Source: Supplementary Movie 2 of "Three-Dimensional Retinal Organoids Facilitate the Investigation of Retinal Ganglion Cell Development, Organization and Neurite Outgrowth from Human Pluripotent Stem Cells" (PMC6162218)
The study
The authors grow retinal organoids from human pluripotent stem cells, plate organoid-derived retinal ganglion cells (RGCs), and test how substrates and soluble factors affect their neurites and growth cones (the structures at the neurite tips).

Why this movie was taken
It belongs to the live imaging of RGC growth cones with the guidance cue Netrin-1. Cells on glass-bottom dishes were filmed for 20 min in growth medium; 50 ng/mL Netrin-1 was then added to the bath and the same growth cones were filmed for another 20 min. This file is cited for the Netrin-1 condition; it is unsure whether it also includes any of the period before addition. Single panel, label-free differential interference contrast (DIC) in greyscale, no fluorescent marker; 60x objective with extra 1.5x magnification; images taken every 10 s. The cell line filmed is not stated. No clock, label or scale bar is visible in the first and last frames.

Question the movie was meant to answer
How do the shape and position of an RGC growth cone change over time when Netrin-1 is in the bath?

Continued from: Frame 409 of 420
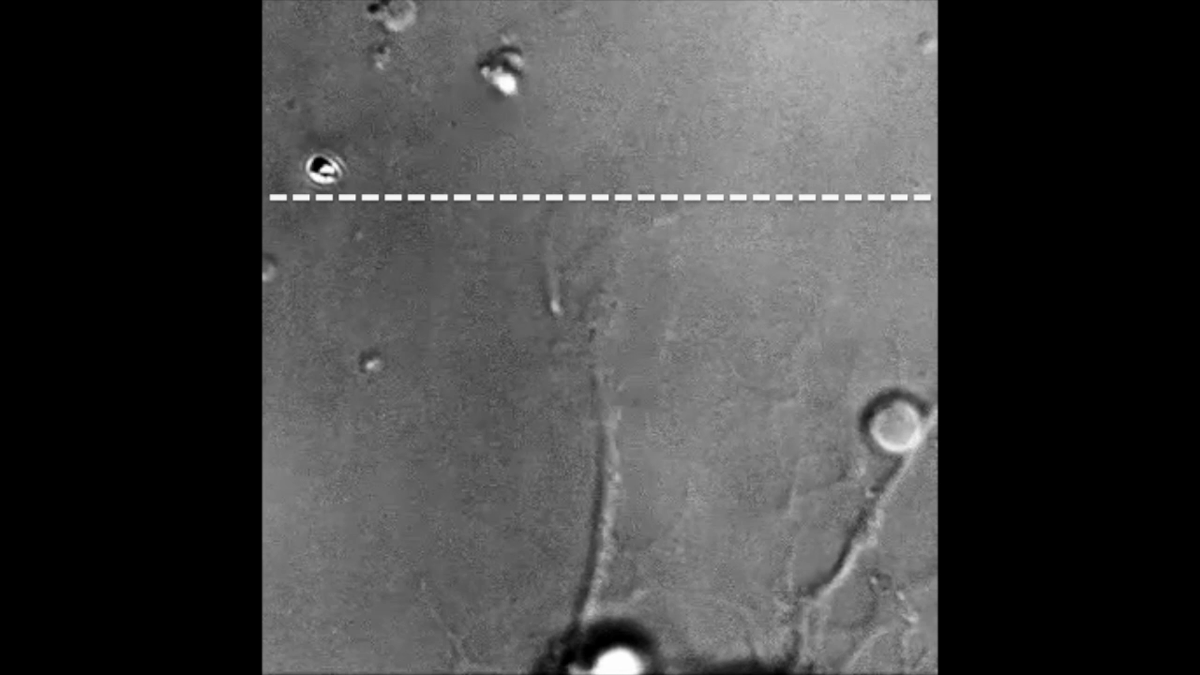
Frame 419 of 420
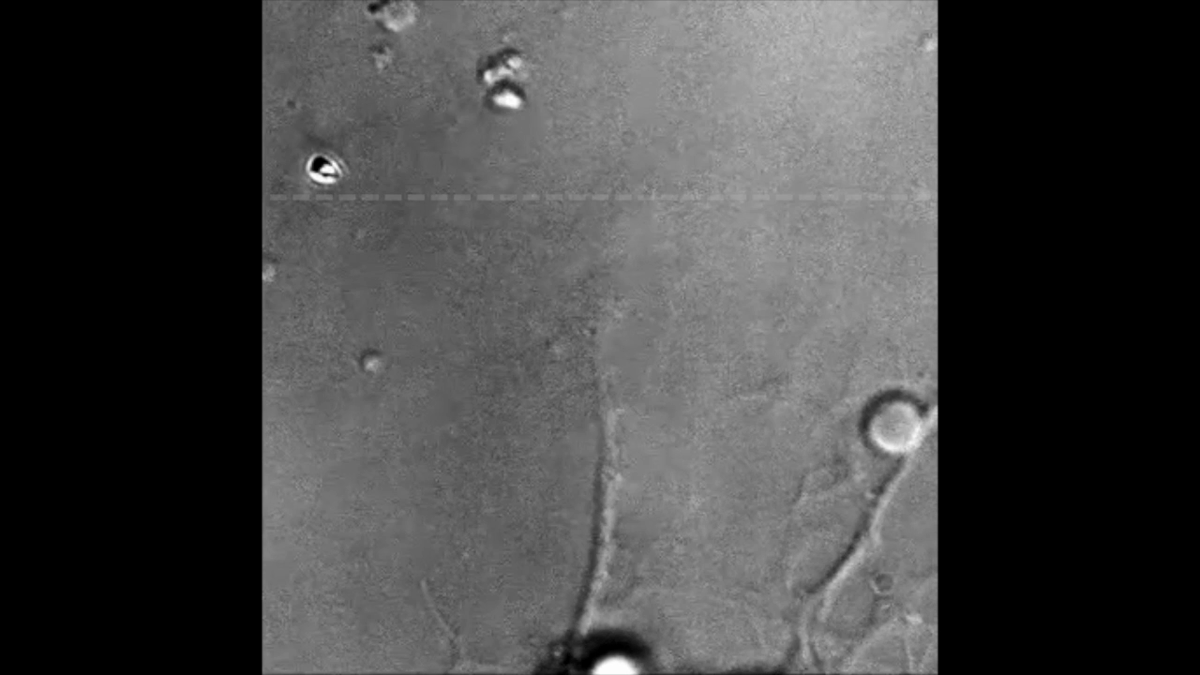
The growth cone runs one more ruffling cycle and ends flat, still spread but without lasting advance. The long fold on the open-substrate flank breaks into a lumpy loop and clears. As it goes, a fresh ruffle rises right at the dashed line, steepens across it, then slips back toward the shaft as a low crest with small lumps before fading. This inward passage again fits retrograde actin flow carrying a weakly attached fold off the edge, though the fold vanishes well before the granular zone.

Because that ruffle arose at the line, thin membrane probably still reached there. Faint lumps remain ahead of the shaft, whose end has not clearly moved.

Over the later treated footage, ruffles repeatedly rose at or across a line that the untreated cone only touched with narrow projections, while the centre and shaft did not follow. Tall folds were also fewer and lower. In spinal commissural neurons, bath Netrin-1 enlarges growth cones within 5 min [PMC4970703], so peripheral spreading would fit. One cone, with a possible focus difference and no vehicle control, cannot establish it.

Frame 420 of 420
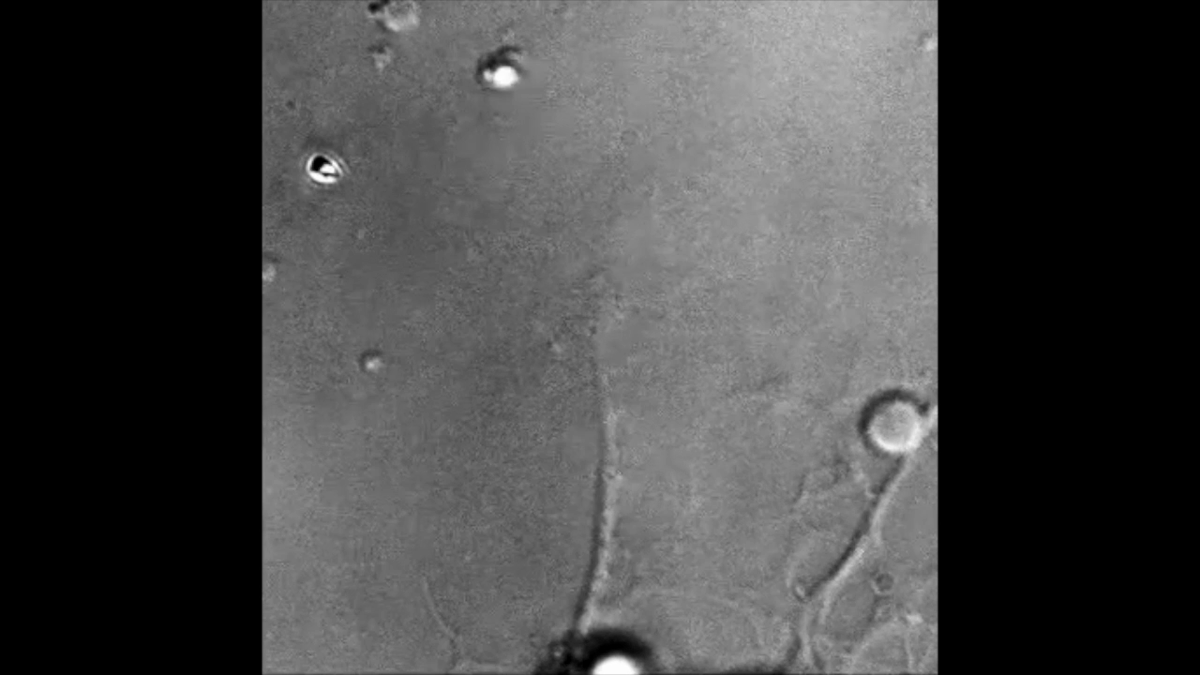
The growth cone stays flat and spread in this last image, with no new ruffle and no movement of the shaft's end. A few faint lumps and a slight oblique trace persist ahead of the shaft, probably organelles or low membrane folds, but they differ too little from the previous image to count as protrusion or withdrawal. The movie therefore ends in a quiet phase between ruffles, when any remaining thin sheet is nearly invisible in DIC, so the lack of a clear edge does not mean collapse.

In the neighbouring network, a fine curved neurite now shows a small rounded knob where it meets the thicker one. This could be a transported organelle, a varicosity or a small ruffle, although a slight focus change may have revealed it.

The final image leaves the conclusion unchanged: lasting axon advance in Netrin-1 was not seen.

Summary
This RGC neurite ends in a flat, nearly invisible growth cone. Actin assembly probably pushes out its thin edge, while retrograde flow carries poorly attached folds back toward the granular centre; DIC shows the folds but not actin. Titles identify the two filmed segments as before treatment (frames 91–210) and after Netrin-1 (301–420), each about 20 min if one frame equals one 10 s image.

Before treatment, tall folds rose about every 2–2.5 min and swept inward: flattened by 2 min (frame 102), a taut crest by 3 min (108), cleared by 5 min (119), a great arched ruffle near 9 min (142–150). Ruffling favoured the flank facing the neighbouring neurites at about 12–15 min (165–184), and narrow projections touched the dashed line (170, 194–198). Nothing held.

In treated footage, a flank spike cleared by 2 min (313) and the granular centre slipped back by 7 min (345). A faint margin became visible past the line from about 5 min (331), and ruffles rose at or across it near 9, 11, 14 and 18 min (354, 365–370, 384–388, 411–414). The cone ended flat (419–420); the shaft's end did not clearly advance.

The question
The movie answers this partly. In Netrin-1, this cone keeps changing shape without collapsing or clearly advancing. Its periphery reaches past a line the untreated cone only touched, repeatedly over the last two thirds of the treated footage, and tall folds become fewer and lower. The granular centre shifts both ways and does not follow. This could reflect Netrin-1-supported spreading, as in commissural growth cones [PMC4970703], spontaneous variation, or a focus change: the margin appears as the shaft sharpens (331). One cone, an edge often invisible in DIC, an unknown delay after addition and no vehicle control prevent a causal answer.

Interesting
First, untreated ruffles travel nearly to the granular centre (106–117, 142–150), whereas the later treated ones fade soon after leaving the edge (384–390, 411–416). Netrin-1 can slow actin flow by strengthening its coupling to adhesions in hippocampal neurons [PMC6080949], so a firmer clutch is possible; lower folds lost from view earlier would look similar. I am confident of the difference, not of its cause. Actin speckle imaging with labelled adhesions would test it.

Second, across the unfilmed gap the rounded neighbour moves about a third of its width toward the network's base, while attached particles stay put, then creeps back by about 10 min (361). Disturbance during addition, followed by relaxing tension, would explain this; a direct effect of the cue is possible. Filming through vehicle and Netrin-1 additions would separate them.

Third, small round bodies sit near the neck through both segments (103–210, 301–352). Their persistence favours vacuoles or organelles over macropinosomes newly formed by each ruffle, with low confidence. Fluorescent dextran uptake with lysosome markers would test this.

